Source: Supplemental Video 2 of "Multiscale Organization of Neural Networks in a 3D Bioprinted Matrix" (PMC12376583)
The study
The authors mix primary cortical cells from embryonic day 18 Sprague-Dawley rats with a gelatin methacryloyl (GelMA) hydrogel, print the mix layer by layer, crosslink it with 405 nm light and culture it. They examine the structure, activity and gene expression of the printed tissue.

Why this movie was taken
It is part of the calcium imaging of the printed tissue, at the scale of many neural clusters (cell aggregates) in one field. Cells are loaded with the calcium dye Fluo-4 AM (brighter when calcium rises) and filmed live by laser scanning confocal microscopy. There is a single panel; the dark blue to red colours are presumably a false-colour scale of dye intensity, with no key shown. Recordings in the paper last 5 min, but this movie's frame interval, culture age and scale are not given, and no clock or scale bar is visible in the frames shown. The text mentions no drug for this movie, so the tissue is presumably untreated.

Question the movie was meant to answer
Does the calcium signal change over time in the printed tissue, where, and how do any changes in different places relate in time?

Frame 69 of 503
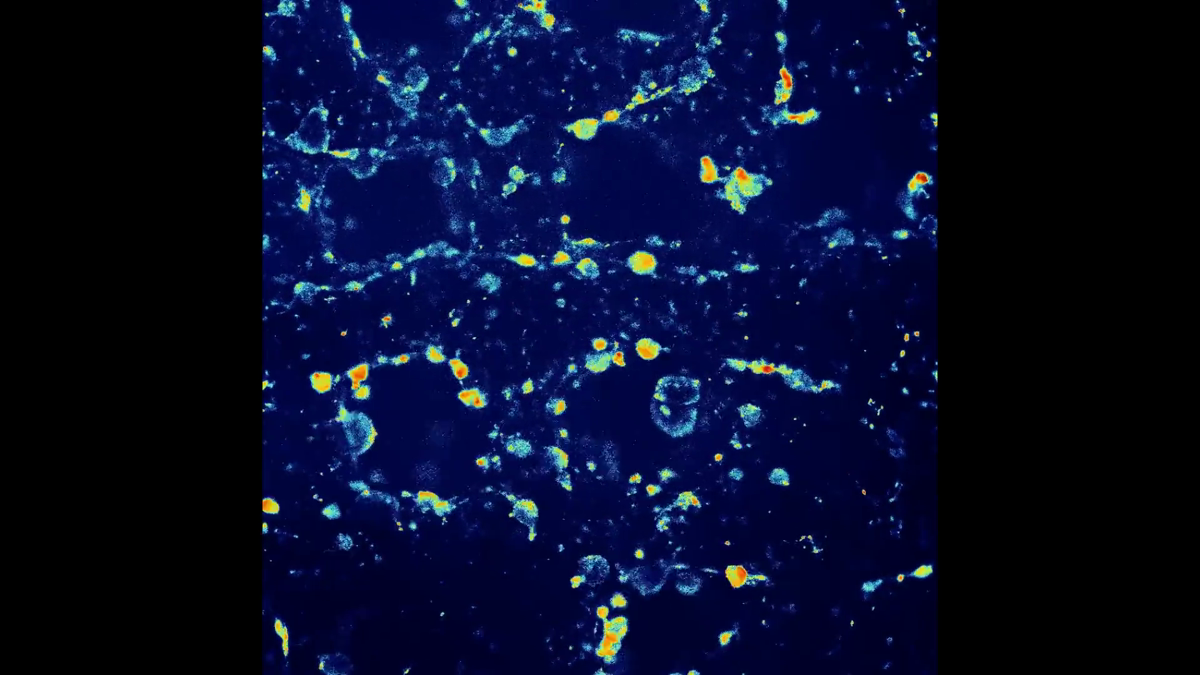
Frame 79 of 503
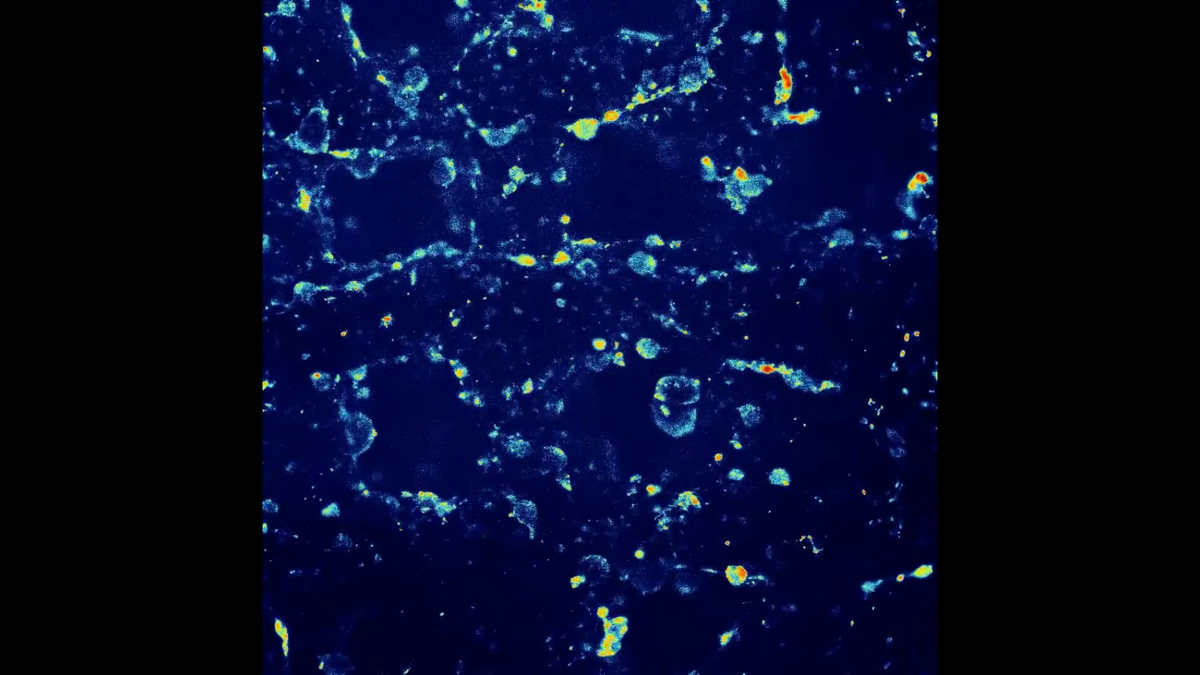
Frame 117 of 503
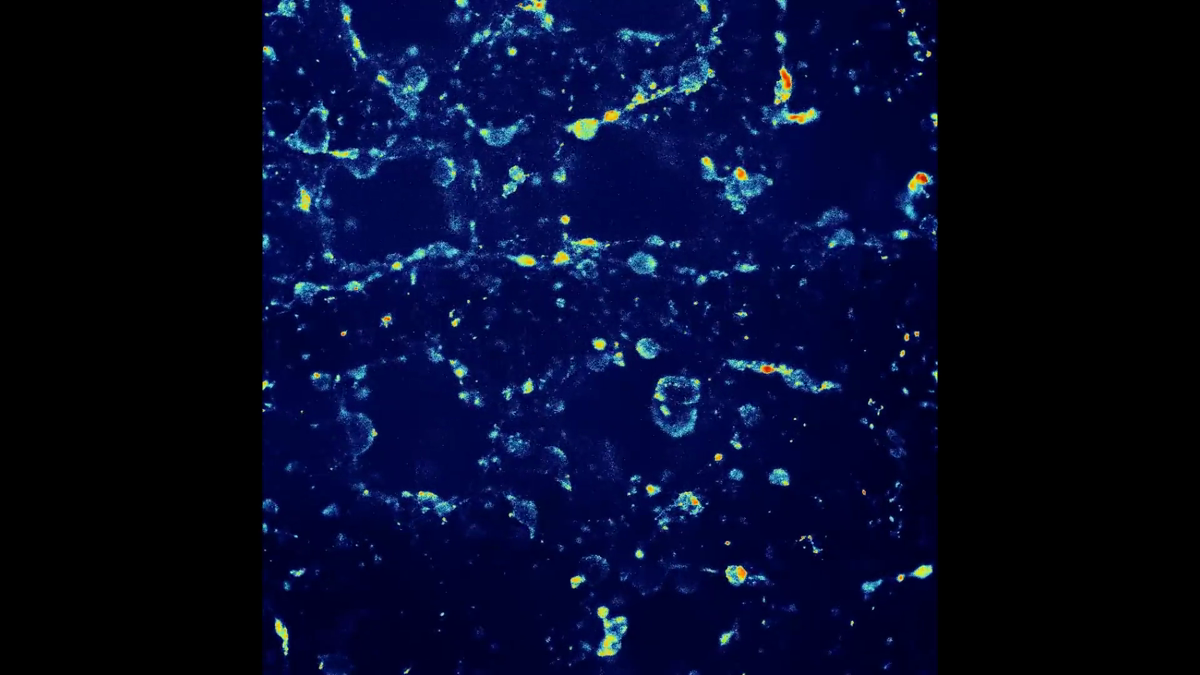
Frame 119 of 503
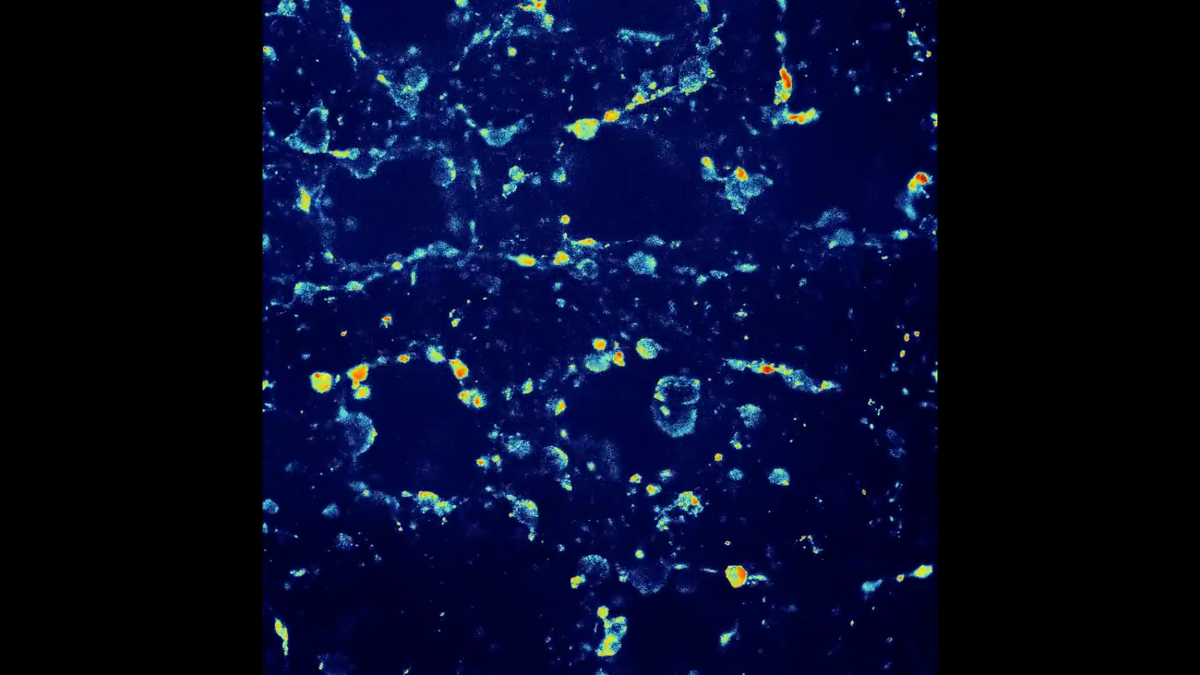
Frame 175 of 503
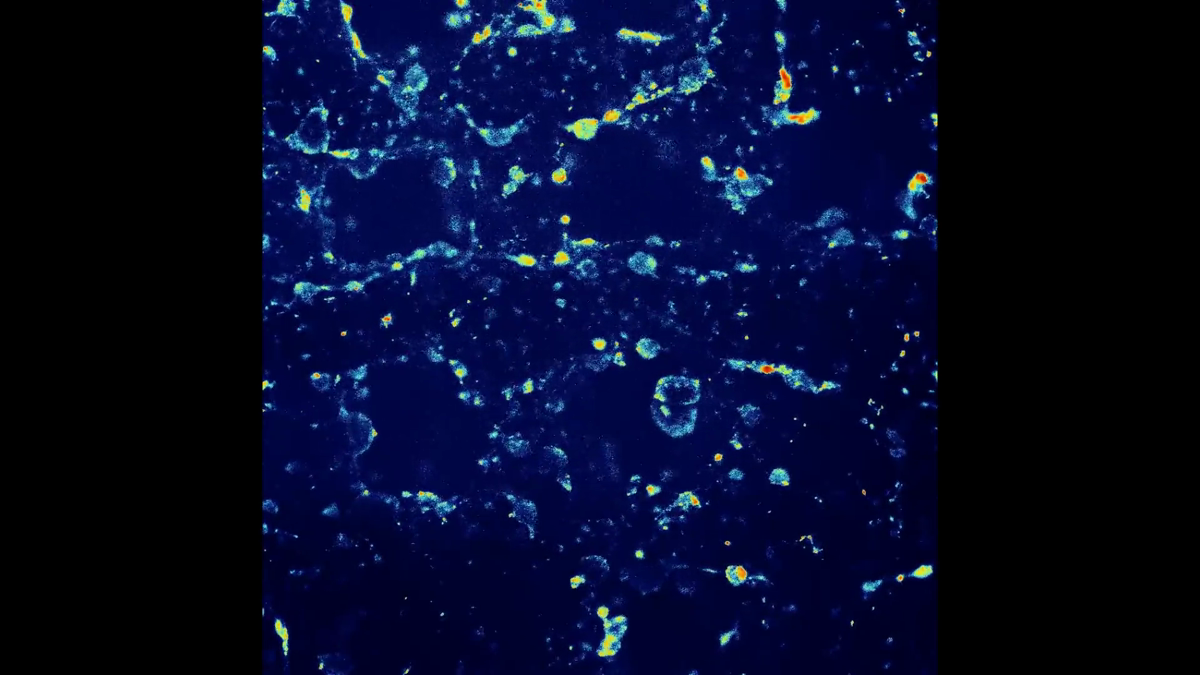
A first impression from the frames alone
Functional groups follow the outlines of the cell-poor gaps. Seen: at 471-472 almost the whole contour of the upper-left gap fires as a closed ring, including the left part of the central strand that forms its lower edge, while cells outside it on the left and below stay quiet. At 69, 119, 391 and 466 the upper border of the lower-left gap fires as a continuous line. Inference: when cells crowd along gel pores or filament edges, neurites may be guided around each wall, making each gap a local circuit with weak bridges to the next. Gel architecture could then set functional modules. Membership is not rigid: the upper-left border was silent at 414 and parts of the lower border can fire alone.

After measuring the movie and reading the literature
Two of four print holes show synchronized rims
In one recording of bioprinted rat nerve tissue, cells around the rim of two of four open print channels flashed together, always along with other cells, while the rims of the other two did not, so hole outlines do not generally set the circuits.

The dark gaps are most likely the channels of about 500 um that the authors print into the lattice, so a gap contour is the wall of a printed filament. What makes cells there fire together cannot be tested from these files: no axons are shown, and the only other movie is structural.

The first reader's main sight is real. After removing repeated frames (201 distinct images), I followed 241 active regions. At 471 all 21 regions on the upper-left wall fire, and at 176 86%; in the other eight population events almost none. The lower-left wall fires all round at 69, 119, 391 and 466. Blur is not the cause: the gap centre barely brightens, and distant pairs give the same result.

The description overreaches in two ways. The ring never fires alone: 30 outside regions join at 471, including the left end of the lower strand. The lower-left wall is part of a 76-region group covering much of the lower field.

The test the reader proposed splits evenly: 2 of 4 walls exceed random outlines, upper-left (+0.45) and lower-left (+0.43), while upper-right (-0.10) and lower-right (+0.06) do not. Since I had drawn outlines after seeing the clusters, I repeated this with automatic ones. The two left gaps held, at the settings that segmented them; two other empty areas showed nothing; the right gaps were not recovered. Straight-line distance explains only 14% of correlation variance, yet within rings contour distance is no better.

I had also thought the filament core might be the true border, because the walls of the filament between the left channels are uncoupled (r 0.02, expected 0.24). Testing all four filaments refuted that as a rule: the others give 0.30, 0.34 and 0.61.

So 'each gap is a local circuit' is not general. A few territories, two of which include a whole channel rim, describe the data; whether the walls help create them, or the overlap is chance, is open. The clearest ring rests on two events.

The paper reports group-wise synchrony without relating it to channels in the passages read. Its Fig 3 shows correlated groups running along a filament past two channels, again against one channel, one module. Fig S6 could not be opened.

Modules shaped by geometry are known from patterned cultures and models; this is a modest further case. Several fields, more events, depth imaging, axon tracing and blind outlines would settle it.

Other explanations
1. Territories unrelated to channels that happen to include two of them (about 40%, not excluded). For: 2 of 4 gaps and 3 of 4 filaments fail the geometric rule; the LL group extends far beyond its wall; few events. Against: UL and LL excess exceeds every compact disc and about 99.5% of random outlines, and survives automatic outlines.
2. Straight-line distance alone (<3%). Against: r 0.85 and 0.02 at matched distance; 14% of variance.
3. Scattered light or blur (<2%). Against: gap centre 4.6 to 5.0 units at 471; excess holds for pairs >=40 px apart.
4. Motion, scaling, repeated frames (<1%). Against: drift 0.1 px or less, repeats removed.
5. Links above or below the focal plane: not excluded and compatible with 1 or the best reading; two out-of-focus cells appearing inside the UL gap fire with the ring at 471.

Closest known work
Nearest: PMC9768383 (opened in passages): rat neurons on PDMS tracks and squares, calcium imaging; spatially compact modules associated with topography, connections follow track ridges. Differs: 2D relief. Left as new: only the example of two channel rims in a bioprint firing as part of larger groups, with two that do not.
PMC7488194 (opened in passages): simulation; obstacles raise modularity and form local microcircuits; circles give communities much like an empty substrate.
PMC12614803 (opened in passages): model in which tracks are weakly coupled modules that sporadically synchronise.
PMC10534818 (opened in passages): adjoining 3D cluster networks burst asynchronously; no channel walls.
PMC12376583 (source, opened): group synchrony, no geometry test.
PMC7841403 (abstract only): calcium network analysis in silk-collagen scaffolds.

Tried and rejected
Filament core as the general functional border: rejected, 1 of 4 filaments. In sliding cuts, the left 260 px gave r 0.62 (expected 0.31) through the UL gap, -0.03 (0.29) in the filament core and about 0.6 through LL. But on the right, deficits occur through the UR gap (-0.26 at y=160) as well as in the core (-0.29 at y=280), and cuts in the vertical filaments show no deficit. Contour distance as the better predictor: rejected for UL, UR, LL. Matplotlib jet inversion: poor fit, replaced. Matching Fig 3c to the movie: no match by eye. Dropping event 471 lowers UL wall r to 0.52 (near-outside 0.27); dropping 176 leaves 0.75 (0.22); LL stays 0.67 to 0.73 (0.36 to 0.41).

